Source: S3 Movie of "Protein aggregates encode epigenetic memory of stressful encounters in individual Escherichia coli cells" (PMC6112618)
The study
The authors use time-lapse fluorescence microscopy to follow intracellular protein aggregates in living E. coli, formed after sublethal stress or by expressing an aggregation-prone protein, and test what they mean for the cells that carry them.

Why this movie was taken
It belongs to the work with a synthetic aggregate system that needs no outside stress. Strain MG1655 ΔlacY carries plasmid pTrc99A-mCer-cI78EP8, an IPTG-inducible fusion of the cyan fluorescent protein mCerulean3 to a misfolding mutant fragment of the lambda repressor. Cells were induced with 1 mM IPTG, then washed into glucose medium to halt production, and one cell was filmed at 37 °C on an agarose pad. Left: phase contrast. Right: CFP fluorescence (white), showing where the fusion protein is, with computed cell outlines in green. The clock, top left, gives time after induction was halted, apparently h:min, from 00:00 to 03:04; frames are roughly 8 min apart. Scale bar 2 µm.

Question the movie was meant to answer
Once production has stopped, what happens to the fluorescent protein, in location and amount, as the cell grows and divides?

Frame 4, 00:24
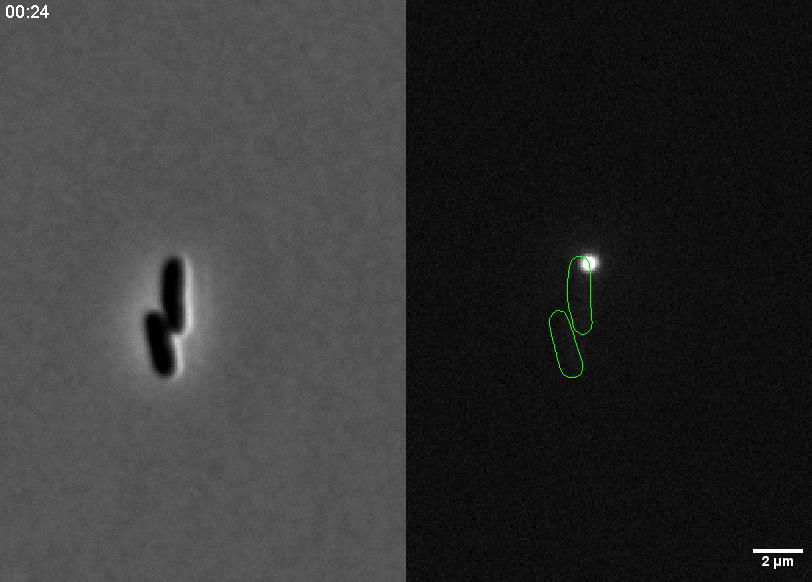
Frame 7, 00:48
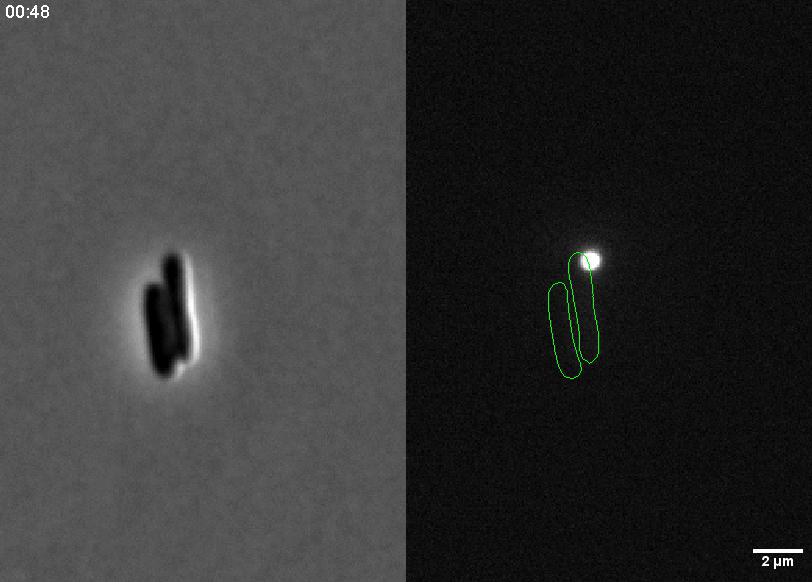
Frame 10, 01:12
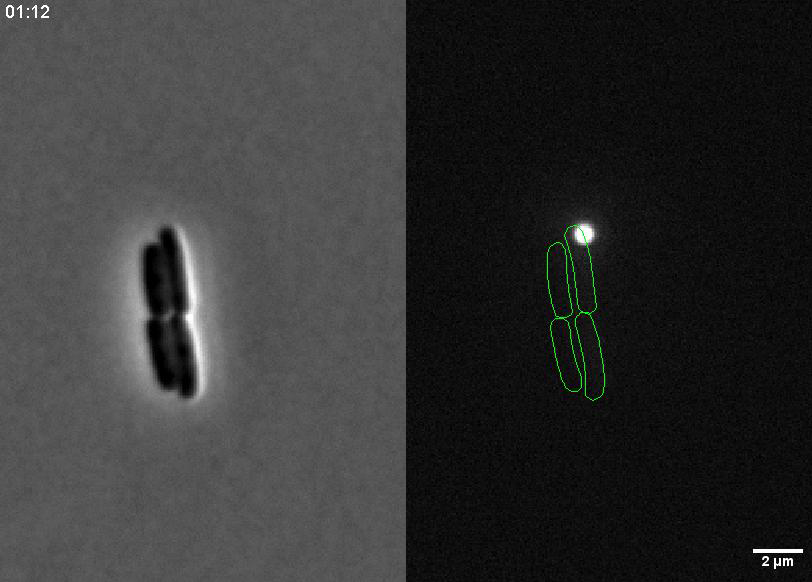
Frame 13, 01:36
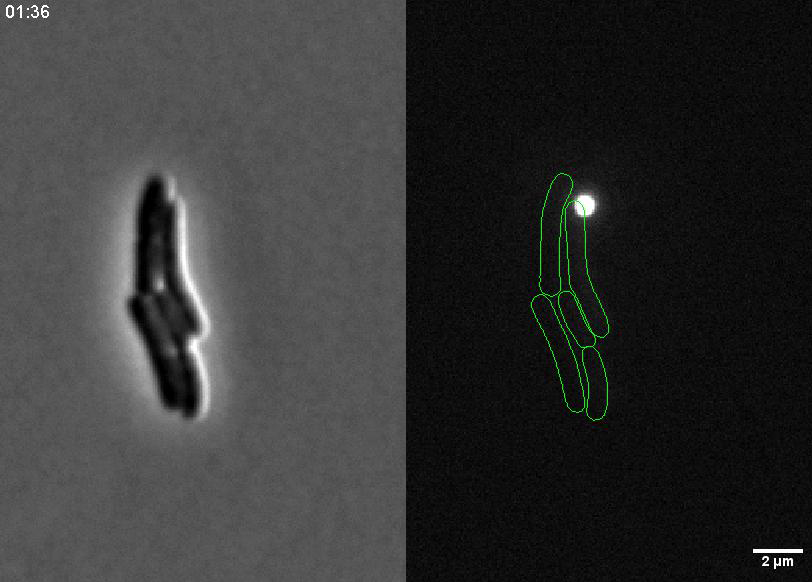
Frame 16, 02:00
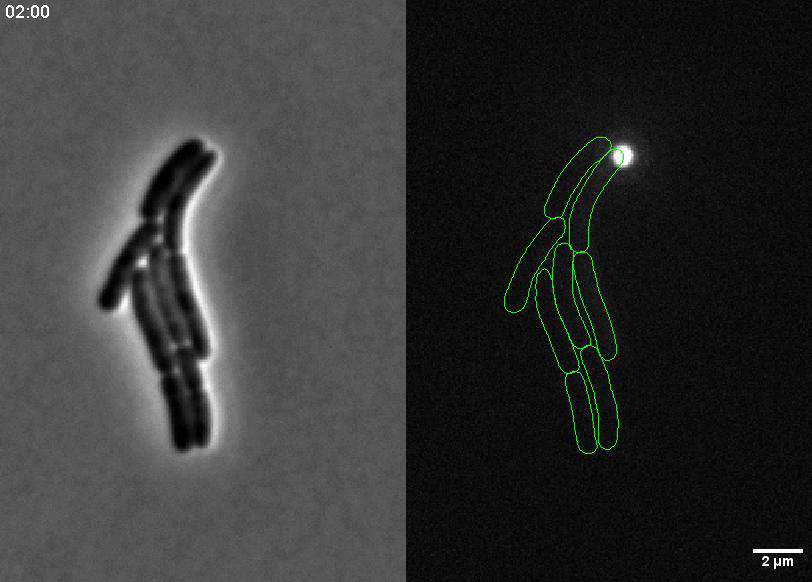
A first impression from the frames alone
The aggregate brightens after induction stops, while the sister half of the same mother cell never lights up. Seen: the unsaturated halo of the focus rises to about 2.4 times its starting level by 00:48 and about 3 times by 02:00. The sister from the first division stays at background and forms no focus. Known: the two halves of a dividing cell normally receive similar plasmid, mRNA and freely diffusing immature protein. Inference: the sister is a built-in control. General leftover synthesis, or maturation of a shared soluble pool, should have shown some signal there too. The added fluorescence more likely comes from material already in the carrier half, such as dark fusion maturing, refolding or being dequenched inside the aggregate. A less expected alternative is that both cells still make some fusion, but aggregate-free cells degrade it while the aggregate captures and protects it. The core is saturated on display, so the size of the rise is uncertain.

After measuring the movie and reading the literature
Protein clump brightens after its production stops
In one filmed E. coli lineage, after cells were washed to stop them making a glowing clumping protein, the existing clump still became about three times brighter within an hour while the clump-free sister cell gained almost nothing; slow lighting-up of protein already in the clump is the likeliest but untested cause.

No test of mechanism was possible: there is no translation block, no unsaturated data and one quantified pair (1 of 1). What follows separates what is seen from what is inferred.

Seen. In unsaturated rings around the polar focus, the glare rises smoothly 2.8-fold in 48 min and stands about 3.2-fold above its start at 02:00, with a half-time near half an hour. Background falls and noise is constant meanwhile, so neither lamp nor display stretch causes it. Frames 1-7 keep nearly one halo shape, which argues against defocus. From frame 9 the values jitter by 10-15% and the outer halo widens, so only the first hour is secure. The core is saturated; the clipped sum alone gains 60,000 grey units.

The sister is not strictly at background. Its excess goes from 3,500 to 5,100 units over frames 3-6 and back to 3,300, a change that glare from its neighbour could cause. It shows no focus above about 2,000 units. So it gains at most about 3% of what the carrier gains. The founder was already deeply constricted at time zero, and its cytosol held only about 5,000 units, so capture of a bright soluble pool cannot supply the rise.

Inferred. The first reader's view that the light comes from material already in the carrier half is the best fit, at about 55%, most simply through slow chromophore maturation. Cyan proteins mature slowly in vivo, at least in yeast. The soluble WT control in Fig 6F also seems to gain total signal by 50 min (by eye), so no special aggregate process is required.

Several results count against this. A constant 90-min induction with the measured half-time predicts only about 1.7-fold. Aggregates of the mCherry version in Fig 9B do not visibly brighten between 0 and 80 min, although mCherry is slow too. Fig 6F dims by 78 min and its timing looks inconsistent with its cell numbers. No mCerulean3 rate for E. coli could be read. Leftover synthesis with degradation in, or absence from, the sister therefore keeps about 25%, and refolding or dequenching about 12%.

The source paper partly shows it: Fig 6B colours the carrier line brighter over generations and Fig 6E shows a larger focus at 50 min, but the passages read discuss only inheritance and disaggregation. The other two movies cannot test it, since IbpA is still being made there.

The nearest opened paper is PMC8938947; what remains is one instance in a bacterial aggregate. Its use is as a caution: in this lineage, fluorescence in the first hour after washout is not a fixed measure of aggregated protein. Chloramphenicol at washout would separate maturation from synthesis.

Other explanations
1. Leftover synthesis after washout, with protein captured in the carrier and degraded or not made in the sister: about 25%. For: maturation alone falls short of x3; Fig 6F would also fit. Against: no sister focus and at most about 3% gain, so nearly all would have to be degraded or never made; washing into glucose is stated to impede production, but no synthesis control was seen. Unequal expression between the two already constricted halves is not excluded.
2. Refolding or dequenching inside the aggregate as the main cause: about 12%. For: the gain is in the aggregate and maturation alone falls short. Against: soluble WT seems to gain as well; nothing measured bears on quenching; mCherry-EP8 shows no visible gain.
3. Focus or optical change: about 7%. For: saturated core, later jitter and halo widening. Against: frames 1-7 scale with nearly one shape.
4. Capture of a soluble fluorescent pool: about 1%. The pool at 00:00 is about 2.8 grey/px over 1,820 px, about 5k, against at least 60k.

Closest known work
Nearest opened: PMC8938947 (passages), in vivo maturation in yeast; cyan proteins mature slowly and an immature fraction persists in dividing cells. Same mechanism; differs: yeast, soluble protein, Cerulean not mCerulean3. What is left as new: the gain seen in a polar E. coli aggregate with a non-gaining sister, n = 1.
PMC6112618 (opened): same strain; effect visible in Fig 6B/6E, not discussed.
PMC3066204 (passages, 37): mCerulean3 maturation similar to mTurquoise; value not read.
PMC13051905 (passages, 29): dark immature fraction of fusions; not cell aggregates.
PMC2893105 (passages, 31): inclusion-body protein can be refunctionalised; no fluorescence gain in passages.
PMC4049505 (passages, 38): fluorescent GFP-variant inclusion bodies; no post-arrest course in passages.
PMC10536567 (passages, 32): cI78EP8 aggregates in B. subtilis; no such rise in passages.
PMC12802146 (passages, 33): mother-cell fluorescence rises from aggregates under constant conditions.
PMC5765880 (Balleza 2018): could not be opened (36).

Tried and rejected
Lamp or contrast drift: background falls while the halo rises. Absolute flux from a clipped Gaussian fit: unstable once the core saturates (34k to 188k, failing at frame 18), so halo scaling is used. Sister signal after frame 8: cells touch and glare correction is asymmetric; values there scatter and some clean cells read 3-9 grey over background, so they neither support nor refute. S1/S2 as repeats: IbpA still produced; their summed light also rises, which shows that such a rise alone is not evidence of maturation. Figure panels: by eye only, no pixel access.

